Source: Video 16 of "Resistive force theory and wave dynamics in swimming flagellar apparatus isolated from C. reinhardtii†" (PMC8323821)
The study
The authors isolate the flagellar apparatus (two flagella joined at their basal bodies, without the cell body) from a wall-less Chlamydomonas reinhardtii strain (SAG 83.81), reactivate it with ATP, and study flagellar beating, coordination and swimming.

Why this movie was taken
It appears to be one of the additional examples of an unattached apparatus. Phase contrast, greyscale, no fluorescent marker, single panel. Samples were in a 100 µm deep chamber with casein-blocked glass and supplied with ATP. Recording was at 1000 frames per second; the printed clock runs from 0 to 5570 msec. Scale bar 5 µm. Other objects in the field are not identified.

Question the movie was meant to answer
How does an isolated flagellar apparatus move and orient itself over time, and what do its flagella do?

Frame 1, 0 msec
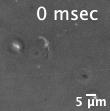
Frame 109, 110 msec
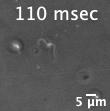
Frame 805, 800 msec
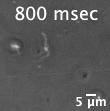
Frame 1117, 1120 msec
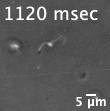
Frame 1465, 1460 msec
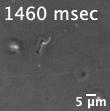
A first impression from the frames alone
The shorter flagellum's 28 per second may be an alias of about 55 per second. Seen: the shorter flagellum's hooks recur about every 34-36 msec, and its whole shape can change between neighbouring distinct images (1110 to 1120, 4770 to 4780). The file has about 465 distinct images in 5573 msec, so the mean spacing is about 12 msec, not 10. The sampling limit is therefore near 42 per second, lower than the 50 my summary gave, and a 28 per second rhythm has only about three samples per beat. Established: a rhythm sampled every 12 msec looks the same at f and at 83-f, so 28 could be about 55 per second. An alias of that kind would make the bend appear to run tip to base. The notes show base-to-tip travel for the longer flagellum, which protects its 20 per second. They document only hooking and straightening for the shorter one. Inference: the ratio of 1.4, and the suggestion that the shorter flagellum is trans, could be wrong; the real ratio could be nearer 2.7.

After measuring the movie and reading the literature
The 28 per second flagellar beat is real
In one pair of isolated algal flagella, the shorter one beats about 28 times per second in all three stretches measured; the suspected 55 per second is ruled out by evenly spaced images every 10 milliseconds, and a faster 72 per second is ruled out if bends run base to tip as usual.

First, what could not be done: the 1000 fps original of this specimen is not available, so the direct test is missing. The choice between 28 Hz forward and 72 Hz backward rests on the usual base-to-tip direction of Chlamydomonas bends.

The first reader feared that the shorter flagellum's 28 Hz rhythm was a false slow reading of 55 Hz. The worry is sensible in kind but uses a wrong sampling interval.

Sampling. The file holds one image per 10 ms. All 558 kept frames differ and the clock's tens digit matched the index in 438 of 438 frames after 1200 ms. Earlier times were read by eye in two stretches. The limit is 50 Hz, so 55 Hz would appear at 45 Hz, and the partner of 28 Hz is 72 Hz.

Beat. Both flagella of this one apparatus were traced in three stretches when it lay nearly flat. The shorter peaked at 27.9, 27.5 and 28.8 Hz, the longer at 20.2, 19.9 and 20.0 Hz; the last of these is weak. At 45 Hz R2 is only 0.02-0.08. That removes 55 Hz.

Direction. The shorter flagellum's bends lag toward the tip in 3 of 3 windows, with intervals excluding zero. The longer flagellum's slope is positive in all three, but its interval includes zero in two. Full-rate plots in the paper show base-to-tip waves in another apparatus and an intact cell.

Would the test notice an alias? Dropping every second image reversed the shorter flagellum in 6 of 6 subsets and the longer in none of 6. Frequencies were less tidy: one longer subset fell to 10.9 Hz, and the shorter ones ranged from 19.5 to 24.4 Hz. In s010, a 26.6 Hz beat stayed forward at 7 and 14 ms and reversed in 3 of 3 subsets at 21 ms. Subsets are short.

Contrary result. A pixel spectrum of the whole tumbling movie showed no separate 28 Hz peak, so the claim is limited to the flat stretches.

Meaning. The ratio is about 1.4, not 2.7. Table 1 of the paper lists an apparatus at 27.7 and 20.8 Hz; it may be this specimen, but that is not stated. Trans flagella beating 30-40% faster than cis are well known, so the ratio would fit a cis/trans pair. Which flagellum is which, and why the rates differ, is untested. The result is ordinary: nothing biological is new.

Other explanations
(1) 55 Hz alias: excluded (under 1%). It needs 12 ms sampling, which this file does not have; at 10 ms it would peak at 45 Hz (R2 there 0.02-0.08 in 3 of 3 windows) and run tip to base.
(2) 72 Hz alias, the correct partner at 10 ms: about 2%. Base-to-tip bends at 72 Hz would appear tip to base; the opposite is seen in 3 of 3 windows. It survives only if true bends run tip to base.
(3) 128 Hz forward: under 1%. Allowed by sampling alone, but the paper's ten apparatuses reach at most 30.6 Hz and its intact cell about 40 Hz.
(4) Rhythm made by tracing or by rotation: about 2%. Curvature does not depend on in-plane rotation, the drawn traces follow the flagellum by eye (one failed frame dropped), and the peak recurs in 3 of 3 windows. Out-of-plane tilt could distort curvature.
(5) The shorter, faster flagellum is trans: cannot tell; no eyespot or age marker is visible.

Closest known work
PMC8323821 (source, opened at passages, with ESI): nearest. Same preparation, two flagella at different rates with base-to-tip waves; Table 1 number 7 gives 27.7/20.8 Hz. It does not name this movie. PMC3973360 (opened at passages): trans beats about 30-40% faster than cis in reactivated cell models; similar ratio, but with an eyespot to identify them. PMC11098555 (opened at passages): cites the same 30-40% and reports cis leading; intact cells. Left as new: nothing biological, only the check that this movie's 28 Hz is not an alias.

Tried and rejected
A whole-movie body-centred pixel spectrum mixed both flagella and tumbling; it showed a broad hump near 16 Hz and no separate 28 Hz peak, so it does not support the reading on its own. The first tracing pass confused the flagella in several frames and was replaced by a constrained pass. From about 1110, 1950 and 3590 ms the longer flagellum was lost by the tracer, so the windows end before or near this; frame 1760 ms was dropped for a failed trace. A fourth traced stretch, 160-290 ms, was neither checked by eye nor analysed. s010 was used only for its first 154 ms, before rotation out of the start sector spoiled the traces. A search on flagellar length and beat rate could not be run, because calls ran out.

